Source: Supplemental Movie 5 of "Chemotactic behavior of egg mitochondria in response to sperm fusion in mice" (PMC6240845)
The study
The authors film living mouse eggs, with and without sperm fusion, to ask how intracellular calcium, mitochondrial activity and the position of mitochondria relate to each other around fertilization.

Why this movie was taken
It is the unfertilized comparison for a movie of a fertilized egg. Eggs arrested at metaphase II were collected from superovulated C57BL/6N females; for this set of experiments the zona pellucida (egg coat) was removed. Red is MitoTracker Red CMXRos, a mitochondrial dye whose loading depends on membrane potential. Green is the calcium indicator Oregon Green 488 BAPTA-1 (brighter when calcium rises). Blue is DAPI, marking egg DNA. Single merged panel with one whole egg and parts of others; each image is reconstructed from a confocal Z-stack. The printed clock (h:min:s) runs from about 5 min to 8 h, counted from the start of monitoring. The paper mentions scans every 5 min for long recordings, but the interval for this file is not stated. No scale bar is visible in the frames supplied.

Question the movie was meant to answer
In eggs without sperm fusion, what do mitochondrial distribution, mitochondrial signal and calcium do over several hours?

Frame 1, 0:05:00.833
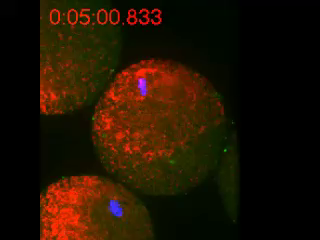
These mouse eggs are paused at metaphase II, with chromosomes held on a spindle near the cortex. In mouse eggs generally, Emi2 maintains the arrest by restraining the anaphase-promoting complex, keeping cyclin B-Cdk1 active. A fusing sperm normally delivers PLCζ, which drives IP3-triggered calcium oscillations; these activate CaMKII, Emi2 is destroyed and meiosis resumes. Mitochondria supply the ATP that pumps calcium back into stores, and calcium entering them can stimulate their metabolism. Without sperm fusion, this movie tests what mitochondria and calcium do when that trigger is missing.

The eggs look arrested now: DAPI marks one compact chromosome mass in each of the two eggs where DNA is visible, narrow and plate-like in the whole egg, with no separating sets or pronuclei. Oregon Green is dim throughout the cytoplasm, consistent with resting calcium, though one time point cannot exclude oscillations. MitoTracker shows polarized mitochondria already: in the whole egg they cluster on the chromosome-bearing side and thin out opposite, while the lower egg's are dense away from its chromosomes, so eggs differ. Because CMXRos loads by membrane potential but can then bind proteins, its brightness reflects both mitochondrial abundance and polarization at loading, and later changes need not report potential alone.

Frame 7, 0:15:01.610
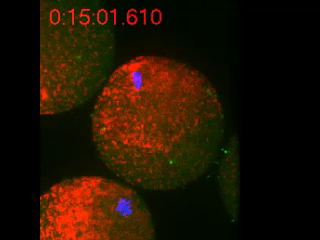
The eggs remain at metaphase II, with no sign that the cell cycle has restarted: each visible DAPI mass is still single, with no separating chromatid sets. The lower egg's chromosomes change from a narrow bar to a broader, ragged patch, mostly by 10 min. This is probably the metaphase plate turning more face-on as the spindle tilts or the zona-free egg rolls, since anaphase should produce two groups.

The eggs are still settling, and they carry their mitochondria with them. In the whole egg, the outline, the chromosomes and the MitoTracker clusters all move the same way, the clusters by about 2% of the egg's diameter per scan. In the lower and upper eggs the mitochondria shift in other directions, as separate rolling eggs would do. This explains more of the change than transport along the cytoskeleton, although the whole egg's coarse clusters also look somewhat finer by 15 min. Its sparse region opposite the chromosomes persists, and the lower egg keeps its dense mass away from the chromosomes.

Oregon Green stays low in the cytoplasm, consistent with resting calcium and no sperm trigger. The clock advances in five-minute steps, however, so a transient lasting a minute or so could fall between scans.

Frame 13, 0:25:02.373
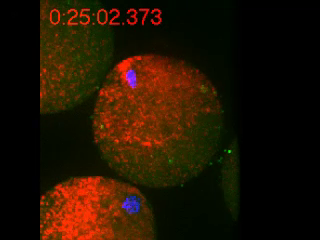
The eggs are still holding metaphase II, and the lower egg now supports the face-on reading of its chromosomes: DAPI marks a rounder, clumpy rosette, as expected when a metaphase plate is viewed down the spindle axis, with no second chromosome set. The rosette moves toward the egg's visible edge while the margin of the dense mitochondrial mass moves the same way, so the whole egg is probably rolling, although some mitochondria may also be spreading toward the spindle.

In the whole egg, the chromosomes and the neighbouring MitoTracker-rich patch shift together toward the near cortex, where the patch becomes more compact. Mitochondria associate with the spindle in other mouse oocyte studies, but slight rotation could produce this shared movement. The mitochondria-poor region opposite the chromosomes persists, so the polarity seen at the start is maintained.

Cytoplasmic Oregon Green stays low at 20 and 25 min, again giving no sampled calcium rise.

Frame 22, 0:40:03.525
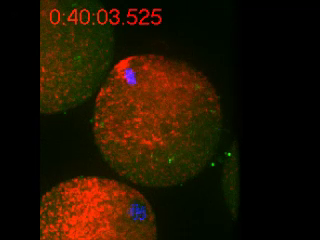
The eggs are still in metaphase II at 40 min: each visible DAPI mass remains single, and neither egg shows separating sets or a polar body. The lower egg's rosette moves farther toward its margin, and its dense mitochondria extend the same way, continuing the probable roll. The rosette looks fainter and more open by 40 min. The whole egg's plate does not dim similarly, so a change in tilt or depth is more likely than chromosome decondensation.

In the whole egg, mitochondrial polarity is softening rather than disappearing. The compact MitoTracker patch stays between the chromosomes and the nearby cortex, while the coarse band bordering the mitochondria-poor side breaks up and scattered mitochondria appear beyond it. Because the plate shifts only slightly, some local transport, probably along cytoskeletal filaments, may add to any rotation.

Oregon Green shows no cytoplasm-wide rise at 30, 35 or 40 min, so mitochondria are redistributing without a sampled calcium increase.

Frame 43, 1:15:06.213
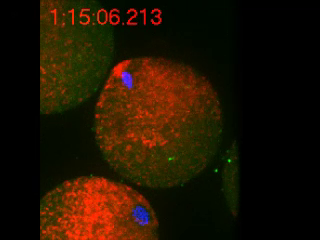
The eggs remain arrested in metaphase II at 1 h 15 min, with one DAPI mass in each egg where DNA is visible and no polar body forming. The lower egg's open rosette alternates between looser and denser before becoming a compact oval. That back-and-forth supports changing tilt or depth over the earlier alternative of chromosome decondensation. The whole egg's plate also narrows gradually, probably turning more edge-on while staying intact.

Mitochondrial rearrangement has slowed. The whole egg has stopped drifting, and its clusters hold their places for tens of minutes while the pattern turns over slowly, probably through local cytoskeletal movement. The MitoTracker-rich patch stays beside the chromosomes, and the cortex above it now forms a shoulder standing about 7% of the egg's diameter beyond the egg's otherwise round outline. In the lower egg, mitochondria now reach the chromosome side: they ring a dark, organelle-free pocket that holds the chromosomes, probably the spindle, and a thin MitoTracker rim separates it from the cortex. The densest mass still lies on the inner side.

Cytoplasmic Oregon Green stays low at every sampled time, with no sign of a sperm-like calcium response, though brief transients between scans remain possible.

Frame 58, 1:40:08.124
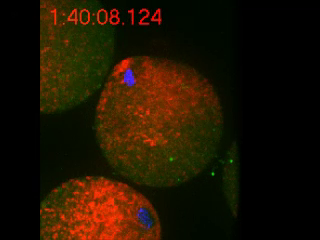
The eggs stay in metaphase II arrest, with no chromosome separation, pronucleus or polar body by 1 h 40 min. The lower egg's chromosome rosette narrows to a fainter, uneven oval as it moves slightly closer to the margin. Its brightness dips and recovers along the way, so the plate is probably turning oblique or changing depth rather than decondensing. The chromosomes stay inside the mitochondria-poor pocket, with a bright MitoTracker rim between the pocket and the cortex, so this egg too has mitochondria outside its probable spindle region.

The lower egg's dense mitochondria extend farther toward the chromosome side and break into coarser clumps separated by gaps. Mitochondria and chromosomes drift together, so rolling explains most of the shift, but the fast-changing texture suggests local regrouping too. In the whole egg, the MitoTracker patch between plate and cortex gets thinner, and the clusters bordering the mitochondria-poor side thin slightly. The overall polarity nevertheless holds.

Oregon Green shows no cytoplasm-wide rise at any sampled point, so this slow remodelling again proceeds without a detected calcium response.

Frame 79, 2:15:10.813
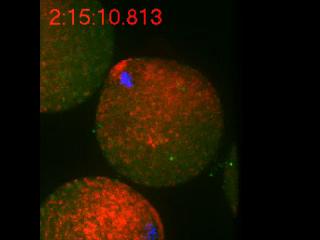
The eggs remain in metaphase II arrest at 2 h 15 min. The whole egg's plate broadens and becomes irregular but stays single, probably through tilting, and no polar body forms. The lower egg's chromosomes slide steadily along its margin until the field edge begins to cut them off, so their shrinking, fragmented DAPI signal is not evidence of chromosome loss or separation.

The lower egg's dense mitochondria shift the same way, leaving a sparser region on the far side. This shared movement strengthens the case for whole-egg rolling. The dense mass now lies beside the chromosomes in projection, so its earlier separation from them partly reflected viewing angle.

In the whole egg, the MitoTracker patch between plate and cortex flattens into a tight cortical cap, while clusters bordering the mitochondria-poor side become finer and slightly dimmer. Overall MitoTracker signal falls by about 8% in both the whole and the lower egg since 1 h 40 min, so bleaching or dye loss common to the eggs probably accounts for much of the dimming.

Oregon Green shows no cytoplasm-wide rise at the sampled times. In the upper egg, however, small discrete granules begin to stand out in this channel. They stay separate instead of spreading, so they are more likely vesicles or autofluorescent bodies than calcium signals.

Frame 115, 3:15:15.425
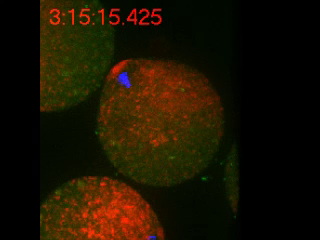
The eggs remain in metaphase II arrest at 3 h 15 min. The whole egg's DAPI mass wobbles in outline but stays single beside the cortex, with no polar body forming. The lower egg's chromosomes slip almost out of the field, so its cell-cycle state can no longer be judged from DNA.

Mitochondrial polarity outlasts the slow remodelling. In the whole egg, the MitoTracker cap between plate and cortex persists and draws out into a thin crescent, while a mitochondria-poor zone still surrounds the plate, probably where the spindle excludes organelles. Clusters bordering the sparse side fade gradually but keep their place, so bleaching, depth or modest dispersal could explain the dimming better than large-scale transport. The lower egg's dense mitochondria keep shifting with its chromosomes, and the thinning side becomes patchier, continuing the roll with some possible local regrouping.

Oregon Green shows no cytoplasm-wide rise at the sampled times, so maintaining this layout requires no detected calcium response.

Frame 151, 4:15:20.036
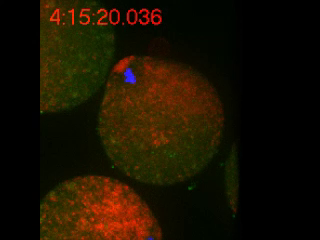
The eggs remain in metaphase II arrest at 4 h 15 min. The whole egg's chromosome mass stays single, with no anaphase or second polar body. A faint, DAPI-negative sphere outside this egg becomes easier to see, but it lies apart from the chromosomes and could be an old polar body or a fragment.

The mitochondrial cap is reshaped locally. Its crescent thickens into a wedge, mostly by 3 h 45 min, then holds. The shoulder over it, growing slowly since the first hour, now stands about a tenth of the egg's diameter beyond the round outline. Plate and cap keep their places under it, so they probably behave as one spindle-cortex domain. Actin-driven cortical remodelling might cause the bulge, but so could pressure from the neighbouring egg. Elsewhere, mitochondrial clusters become finer and the sparse pole persists. The lower egg's dense mitochondria also become finer and gather closer to its chromosome side.

The upper egg's granules in the Oregon Green channel are now more distinct, and similar ones show at the whole egg's sparse pole. One peripheral spot in the whole egg flares at 3 h 55 min, in one scan only and without spreading, so it is no sperm-like calcium wave; the cytoplasm stays dim at the sampled times.

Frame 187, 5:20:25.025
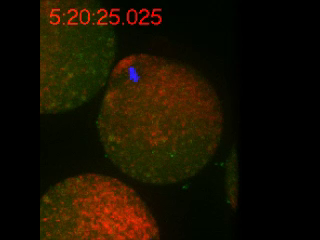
The whole egg keeps its metaphase II arrest through 5 h 20 min. Its DAPI mass tightens from a ragged patch into a narrow single bar, so the plate is probably turning edge-on, with no anaphase or polar body. Mitochondria-poor zones flank the bar, probably marking the two spindle halves. That geometry suggests a spindle lying roughly parallel to the cortex, as is usual in mouse eggs at this stage (PMC8448345). The lower egg's chromosomes leave the field by about 4 h 45 min.

The mitochondrial cap stays beside the plate but loses its sharp wedge shape, becoming dimmer and thinner mainly at the end, as the overlying bulge broadens. Since 4 h 15 min MitoTracker falls by roughly 4% in the lower egg and 9% across the whole egg, but by almost 20% in the cap. Shared fading through bleaching or dye loss therefore contributes, and the extra loss in the cap probably reflects local spreading or a depth change. Elsewhere, fine clusters regroup while both eggs keep their uneven mitochondrial layout.

Oregon Green shows no cytoplasm-wide rise at the sampled times, only small persistent spots, so this remodelling again proceeds without a detected sperm-like calcium response.

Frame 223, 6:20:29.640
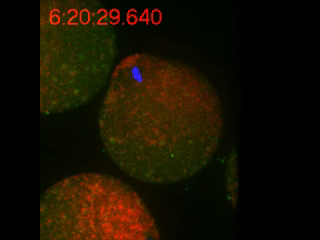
The whole egg remains arrested in metaphase II at 6 h 20 min: its plate stays a single, nearly edge-on bar that shifts only slightly, with no chromatid separation or polar body. A mitochondria-poor zone still flanks the plate, which fits a stable spindle keeping organelles out. The lower egg's chromosomes stay out of view, so its stage cannot be judged.

The mitochondrial cap keeps its place between plate and cortex but does not recover its wedge shape. It stays fairly compact until about 5 h 45 min, then draws out along the rounded bulge into a thinner, dimmer crescent, fading faster than the cytoplasm around it. Spreading along the cortex fits this better than bleaching alone, though a depth change could add to it. Elsewhere in this egg, mitochondria look finer and slightly dimmer, while the sparse pole persists. The lower egg stays much brighter and regroups its clusters without losing polarity.

Oregon Green shows no cytoplasm-wide rise at the sampled times. One tiny spot persists at the sparse pole without spreading, so it does not report a calcium wave. Small granules in this channel become more numerous there.

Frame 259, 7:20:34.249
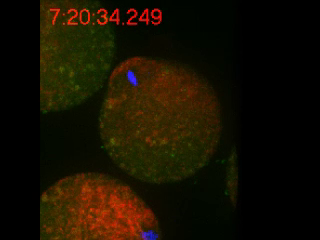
The whole egg still holds metaphase II at 7 h 20 min, and the lower egg's DNA can be judged again. Its chromosomes begin to reappear at about 6 h 35 min and by 7 h 15 min form a clumpy patch beside the dense mitochondria, with no pronucleus or second set in the visible part. The egg's outline barely moves, so it has probably rolled partly back, or its spindle has shifted along the cortex. The whole egg's plate remains a single, nearly edge-on bar, with no polar body.

The whole egg's MitoTracker cap thins further into a crescent lining the rounded bulge, and the mitochondria-poor area between cap and plate becomes clearer. Mitochondria are probably spreading along the cortex while the spindle region still excludes them, though slight rotation could contribute. Elsewhere their signal becomes dimmer and more diffuse, with a few coarse clusters bordering the persistent sparse pole. Dispersal, bleaching or depth could explain this; lost potential cannot be inferred from CMXRos alone.

Oregon Green shows no cytoplasm-wide rise at the sampled times.

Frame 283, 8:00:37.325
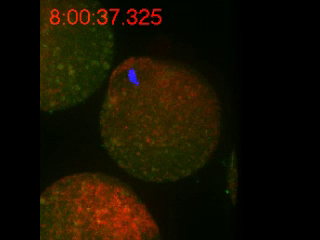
The whole egg ends the recording still in metaphase II: its DAPI plate remains one nearly edge-on bar at 8 h, with only small outline changes and no polar body. The lower egg's chromosomes slip back out of the field, unevenly, and are gone by 8 h. Its outline stays put, so rolling or spindle drift along the cortex remains likely, and its final stage cannot be read.

The whole egg's mitochondrial cap persists as a cortical crescent, with the mitochondria-poor spindle region beneath it. The coarse clusters bordering the sparse pole break into finer specks, so that boundary softens although the polarity survives. Local dispersal probably contributes, but depth or dye loss could too. The lower egg stays brighter and keeps its dense mass.

Oregon Green shows no cytoplasm-wide rise at the sampled times. Over eight hours, then, the whole egg slowly remodels its mitochondria without visible activation or a detected sperm-like calcium response, though five-minute sampling could miss brief transients.

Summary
Without a sperm trigger, these mouse eggs have nothing to supply PLCζ and set off the calcium oscillations known to destroy Emi2 and end metaphase II. The whole egg accordingly keeps a single DAPI plate beside its cortex from 5 min to 8 h, with no anaphase, second polar body or pronucleus. The lower egg's chromosomes turn and drift together with its mitochondria, probably through rolling, and leave view by about 4 h 45 min. They return only from about 6 h 35 min to 7 h 55 min, so its final stage is unknown.

Mitochondria still rearrange, but slowly. During the first half hour the eggs settle and carry their mitochondria along. After that, the whole egg's clusters hold their places for tens of minutes while the pattern gradually turns over. A compact mitochondrial cap sits between plate and cortex, changes shape repeatedly, and from about 5 h 45 min draws out into a thin crescent over a mitochondria-poor spindle region. The opposite pole stays sparse, yet the bias weakens: the chromosome-side half goes from about 1.9 to 1.5 times as bright as the far half. MitoTracker falls by about half in the whole egg and, from its early peak, by about a third in the lower one. Oregon Green shows no cytoplasm-wide rise at any sampled time. The whole egg's outline also shrinks by about 6% in diameter between 25 min and 8 h, for an unknown reason.

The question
The movie answers partly. Distribution is clearest: 5 min, 40 min, 2 h 15 min, 5 h 20 min and 8 h show local remodelling within a weakening but lasting polarity. In the two companion movies of fertilized eggs (Movies 4 and 6), mitochondria instead gather toward the egg centre, by about 3 to 3.5 h; nothing similar happens here. Mitochondrial signal declines steadily in the whole egg after about the first hour, and the other eggs fade too, so bleaching or dye loss probably contributes. Dispersal, depth and reduced potential cannot be separated from these, since CMXRos binds protein and is retained after potential is lost (PMC11083894). Calcium drifts smoothly, by no more than about 4% between scans in any egg. The same five-minute sampling catches jumps of 50 to 90% in the fertilized eggs, so a long sperm-like series would probably have been caught, although isolated brief transients could still be missed. With one whole egg here, rolling, and display settings that may differ between movies, generality remains untested.

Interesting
1. The whole egg's cortex bulges over its spindle. The shoulder is visible by 25 min and grows to about a tenth of the egg's diameter by 4 h 15 min. Actomyosin remodelling near chromosomes could cause this, perhaps with ageing; neighbour contact is an alternative. Confidence: high for shape, low for cause. Test: film isolated eggs with actin and myosin reporters, with and without inhibitors.

2. A mitochondrial cap lies between plate and cortex, outside a mitochondria-poor spindle region. The lower egg shows a similar arrangement at 1 to 2 h: a thin cortical MitoTracker rim outside a dark pocket holding the chromosomes. The mitochondria might supply ATP locally, or be trapped by spindle exclusion. Confidence: high for the cap, low for function. Test: label tubulin, image an ATP sensor, and depolymerize microtubules or actin separately.

3. The upper egg gains discrete granules in the Oregon Green channel from about 2 h 15 min. They are distinct by 3 h 45 min and strongest at 8 h, and the other eggs acquire smaller ones. A fertilized egg in Movie 4 also carries such granules, so they are not special to unfertilized eggs. They could be vesicles taking up indicator, autofluorescent lysosomes, or a light-induced stress response, rather than calcium signals. Irradiated CMXRos can damage mitochondria in cultured human cells (PMC6009383). Confidence: high for their appearance, low for identity. Test: film unlabelled eggs, add lysosome and membrane markers, and vary light dose.

